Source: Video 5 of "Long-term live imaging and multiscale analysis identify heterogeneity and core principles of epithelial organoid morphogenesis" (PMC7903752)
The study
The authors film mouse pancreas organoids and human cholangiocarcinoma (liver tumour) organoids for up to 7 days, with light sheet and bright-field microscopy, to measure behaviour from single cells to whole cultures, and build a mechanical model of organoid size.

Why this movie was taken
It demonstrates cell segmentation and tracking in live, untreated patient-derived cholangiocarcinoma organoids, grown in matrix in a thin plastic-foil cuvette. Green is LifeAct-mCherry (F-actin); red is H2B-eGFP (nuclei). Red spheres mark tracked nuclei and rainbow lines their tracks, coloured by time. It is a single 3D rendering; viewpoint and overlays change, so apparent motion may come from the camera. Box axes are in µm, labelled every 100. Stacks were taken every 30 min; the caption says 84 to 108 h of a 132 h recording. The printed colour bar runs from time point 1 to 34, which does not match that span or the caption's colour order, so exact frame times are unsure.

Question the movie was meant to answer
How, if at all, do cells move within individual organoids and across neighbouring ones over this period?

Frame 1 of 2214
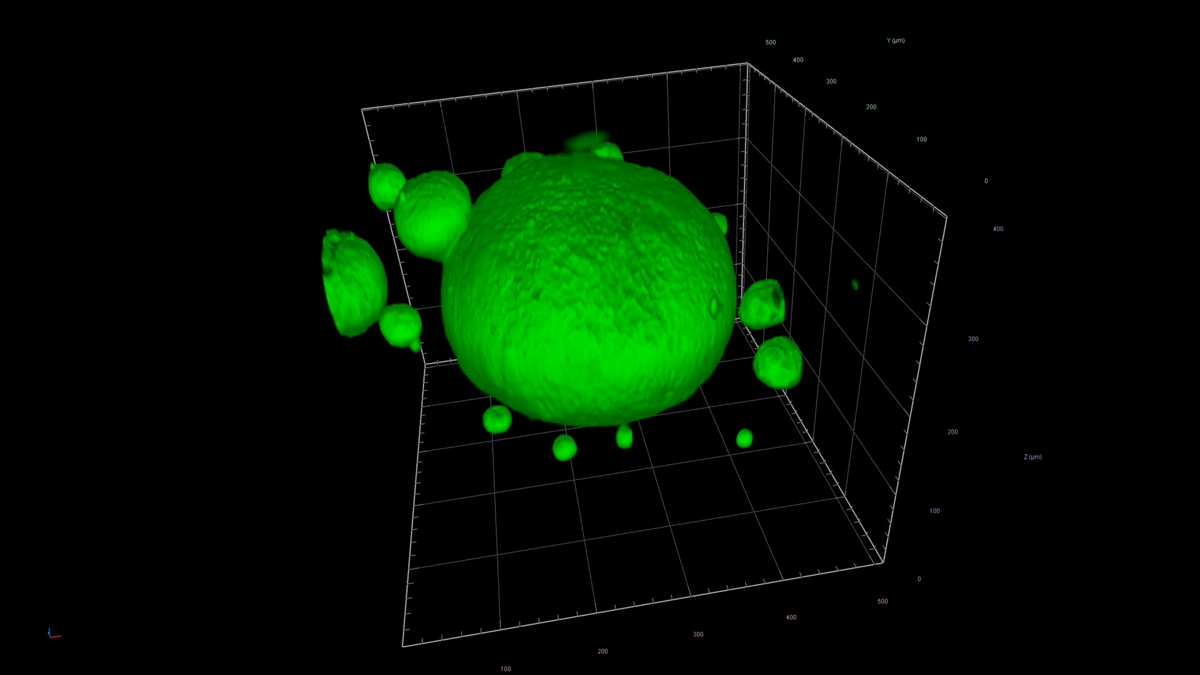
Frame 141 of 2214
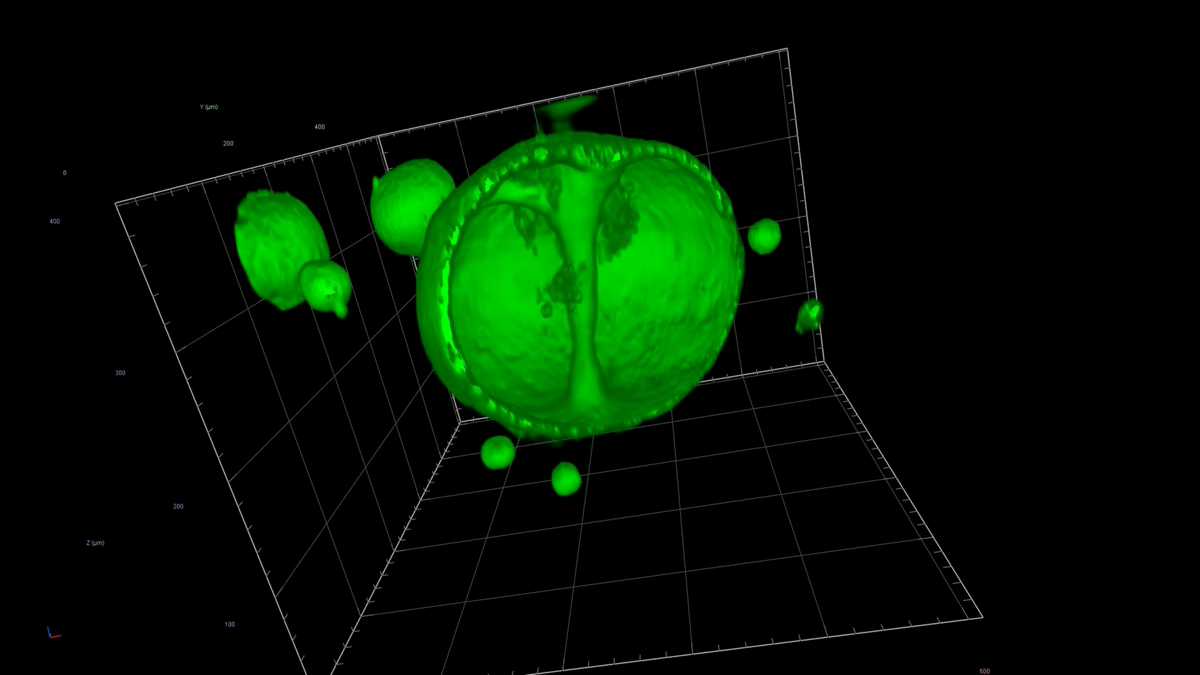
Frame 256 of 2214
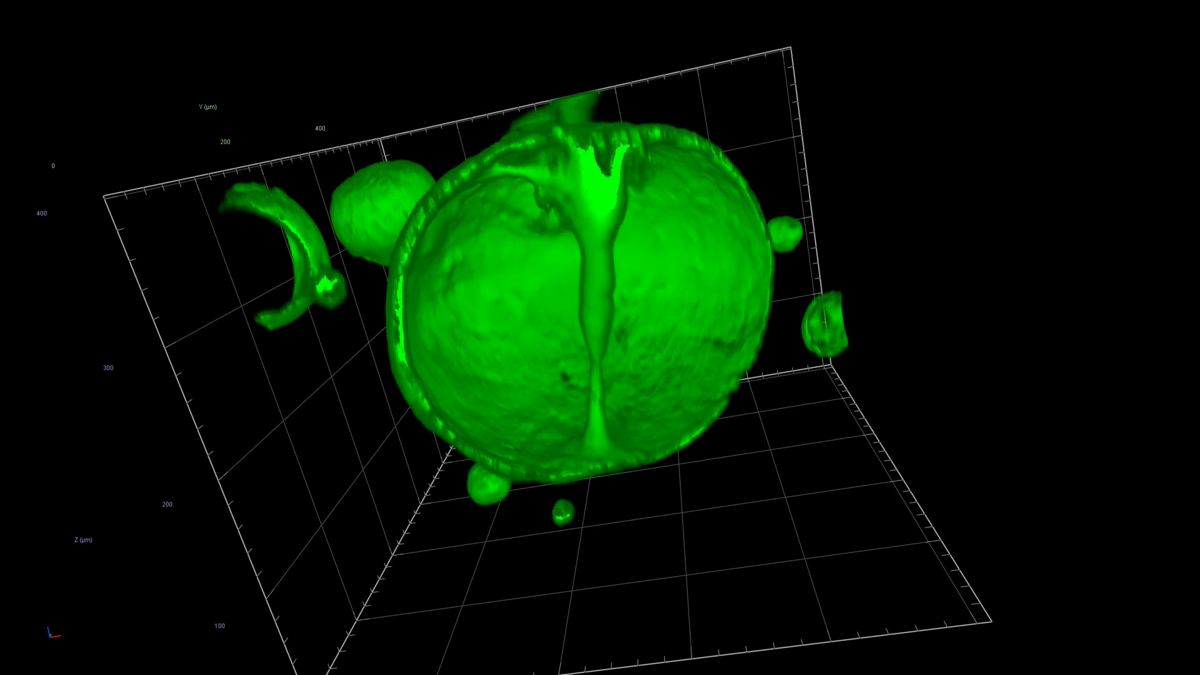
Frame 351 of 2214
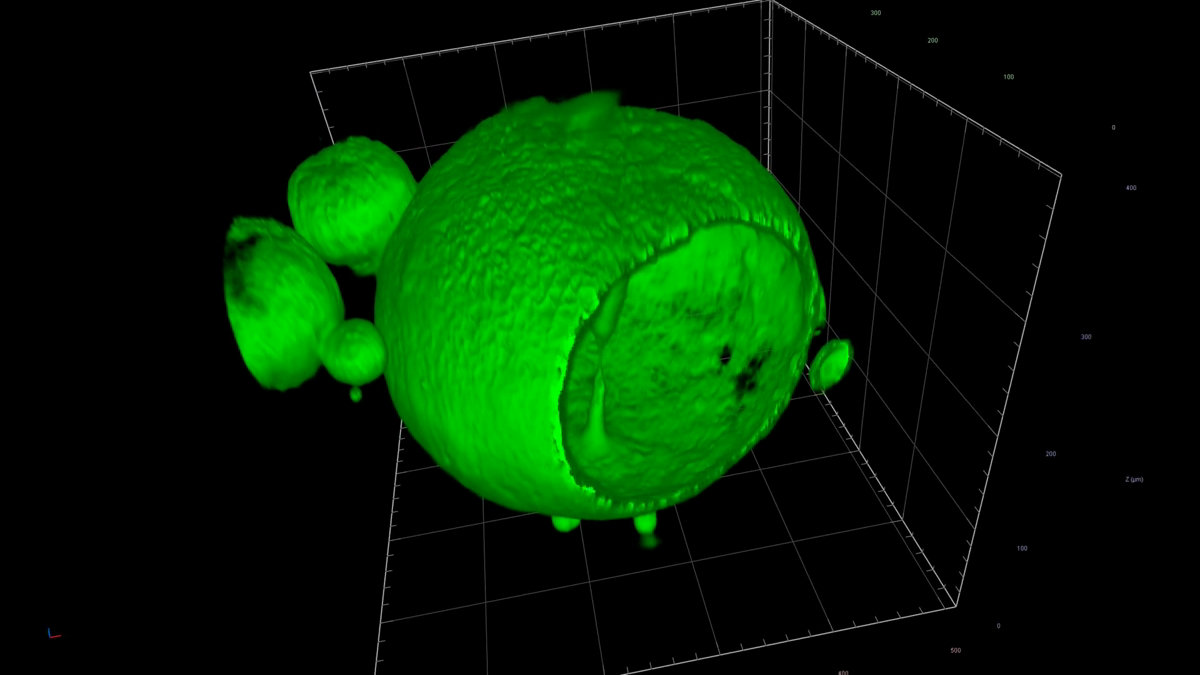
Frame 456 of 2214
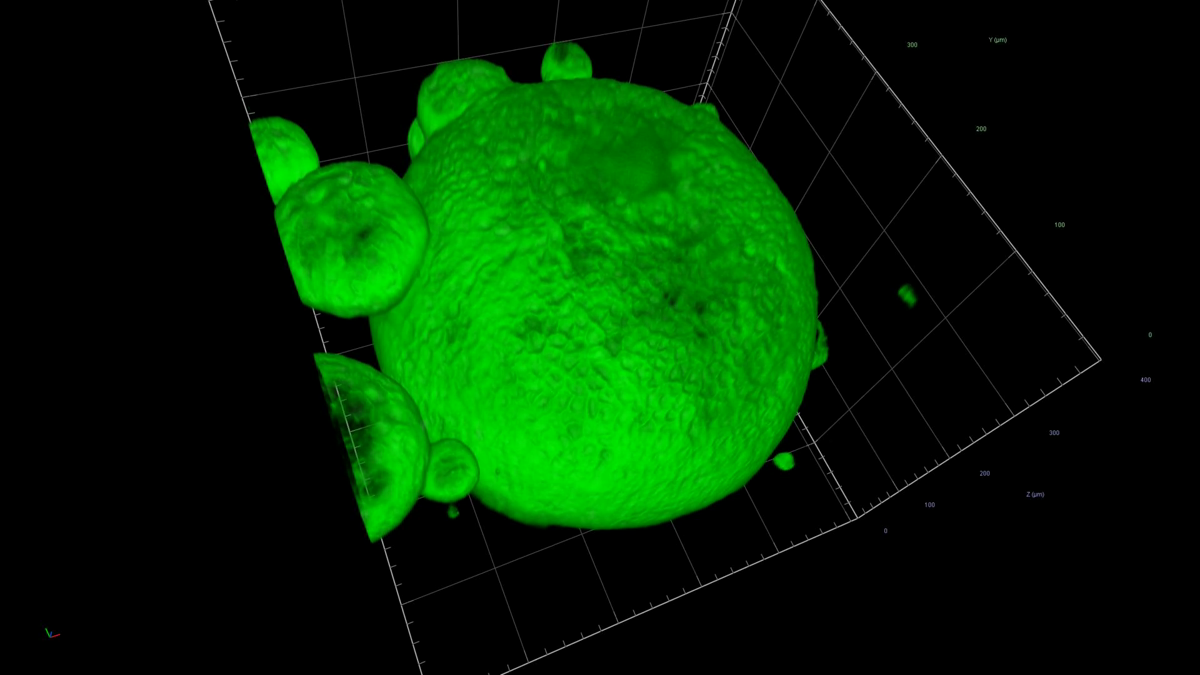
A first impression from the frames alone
A second arched ridge next to the septum seems to lose its connection and retract to a hooked stump, then a knob. Seen: at frames 125–188 an arch runs from the outer wall toward the septum and frames one chamber. By frames 250–256 it ends short of the septum in a curled edge, and near frame 313 a rounded knob remains. The notes followed only the main column. Inference: the partition may be a perforated sheet whose windows enlarge and merge, leaving strands that detach in turn. This could be how a subdivided lumen becomes one cavity. The fixed cut may instead have let the arch move out of the rendered volume.

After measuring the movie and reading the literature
Second strand inside tumour organoid also snaps
Inside one large liver-tumour organoid a second cell strand thins, snaps and shrinks back, as the paper already shows, but the hook and knob seen in this movie are mostly a ragged rendering hole and a change of camera and cut, and may not be that strand.

The claim that cannot be tested here comes first: whether the arch in this view is the strand that snaps. That needs raw unclipped stacks or registration of two rendered movies, and neither is possible.

A large cholangiocarcinoma organoid, presumed fused from several, keeps strands of epithelium crossing its lumen. The first reader followed an arch beside the main column and proposed that it detaches, curls to a hook and ends as a knob.

Part of that stands. The camera is still from frame 157 to 293. The arch's lower rim is unbroken from wall to column until 225 and ragged from 229, with a local rise in change. The rest does not. The upper shelf stays joined to the column in the rendering to 297, and two texture measures show no step. Similar tattered patches exist from the start, and in Video 4 the LifeAct signal around the pole drops out while nuclei remain. The cut face of the column starts growing at the same step, so a clipping effect is possible. The knob is far wall, seen once camera and cut move again.

A second strand nevertheless breaks. In Video 4, the same organoid from another side, 1 of 2 strands parts: one 93 px ridge at frame 254 becomes two pieces whose centres separate from 43 to 61 px over the next four sampled time points, frames 258 to 271, and median contrast falls from 43 to 20. Minimum contrast and ridge length alone did not discriminate, so the break rests on those measures plus the images. The other strand thins and is not shown to part. The arch changes about 1.5 h later than this break by my count, and matching strands between views required assuming a mirror image. I put identity at 0.5.

The paper already reports the event: in text, in its definitions, in Fig. 2, where one strand is whole at 88.5 h and two stumps at 91.0 h, and as a cartoon in Fig. 7. Figs 1, S5 and S7 add no further strand break. What is left is that the arch is unmarked and breaks are unmeasured.

Cause was not tested. A perforating septum is seen in Video 3, 1 of 1, but no merging windows were seen in this organoid. Related papers describe lumens fusing through broken junctions or relaxing to one sphere. All statements concern one organoid. As a finding it is ordinary for this paper and scores low.

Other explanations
(1) Rendering or clipping effect on a wall fold or buttress unrelated to the snapped strand: 0.4. For: abrupt change, ragged texture elsewhere from the start, flat cut face appearing on the column at the same step, shelf still connected, knob only after the camera moves, 1.5 h mismatch. Against: a real strand break nearby in time.
(2) Perforated sheet whose windows enlarge and merge: 0.1. For: Video 3, 1 of 1 septum opens by a window. Against: 0 merging windows seen here; Video 4 shows discrete strands from the start. The earlier history is not filmed, so an earlier sheet is untested.
(3) Debris hides the join: 0.1, overlapping with the others. For: small bright nuclear clumps around the pole in Video 4. Against: they are not green. Nuclei were not shown with the arch in this movie, so it is untested.

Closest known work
PMC7903752 (source, opened): the nearest; same organoid, same event. Left as new: only that an unmarked arch in the 3D view changes near the time of the reported break. PMC12238380 (opened, passages): MDCK lumens fuse by breaking the junctions separating them; no long multicellular strands in the passages read. PMC12807866 (opened, passages): pancreatic organoid lumina fuse to one sphere depending on proliferation and pressure; no strand breakage in the passages read. PMC11269295 (opened, passages): PDAC microlumens swell and fuse; ruptures described are of outer branches.

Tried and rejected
Knob as a retracted stump: rejected. Gradient energy and dark fraction in the web: uninformative. Minimum path contrast and single-piece ridge length in Video 4: do not by themselves separate intact from broken. Fig. 2 lower-row panels as clock: the 91.0 h panel resembles a later movie frame than its label predicts; not used. Strand identity by direction: ambiguous under mirroring. Video 1 as a source of further cases: cannot resolve strands. Thirty-four time points at 30 min from 84 h end at 100.5 h, fitting the colour bar and the last Fig. 2 panel but not the caption's 108 h.

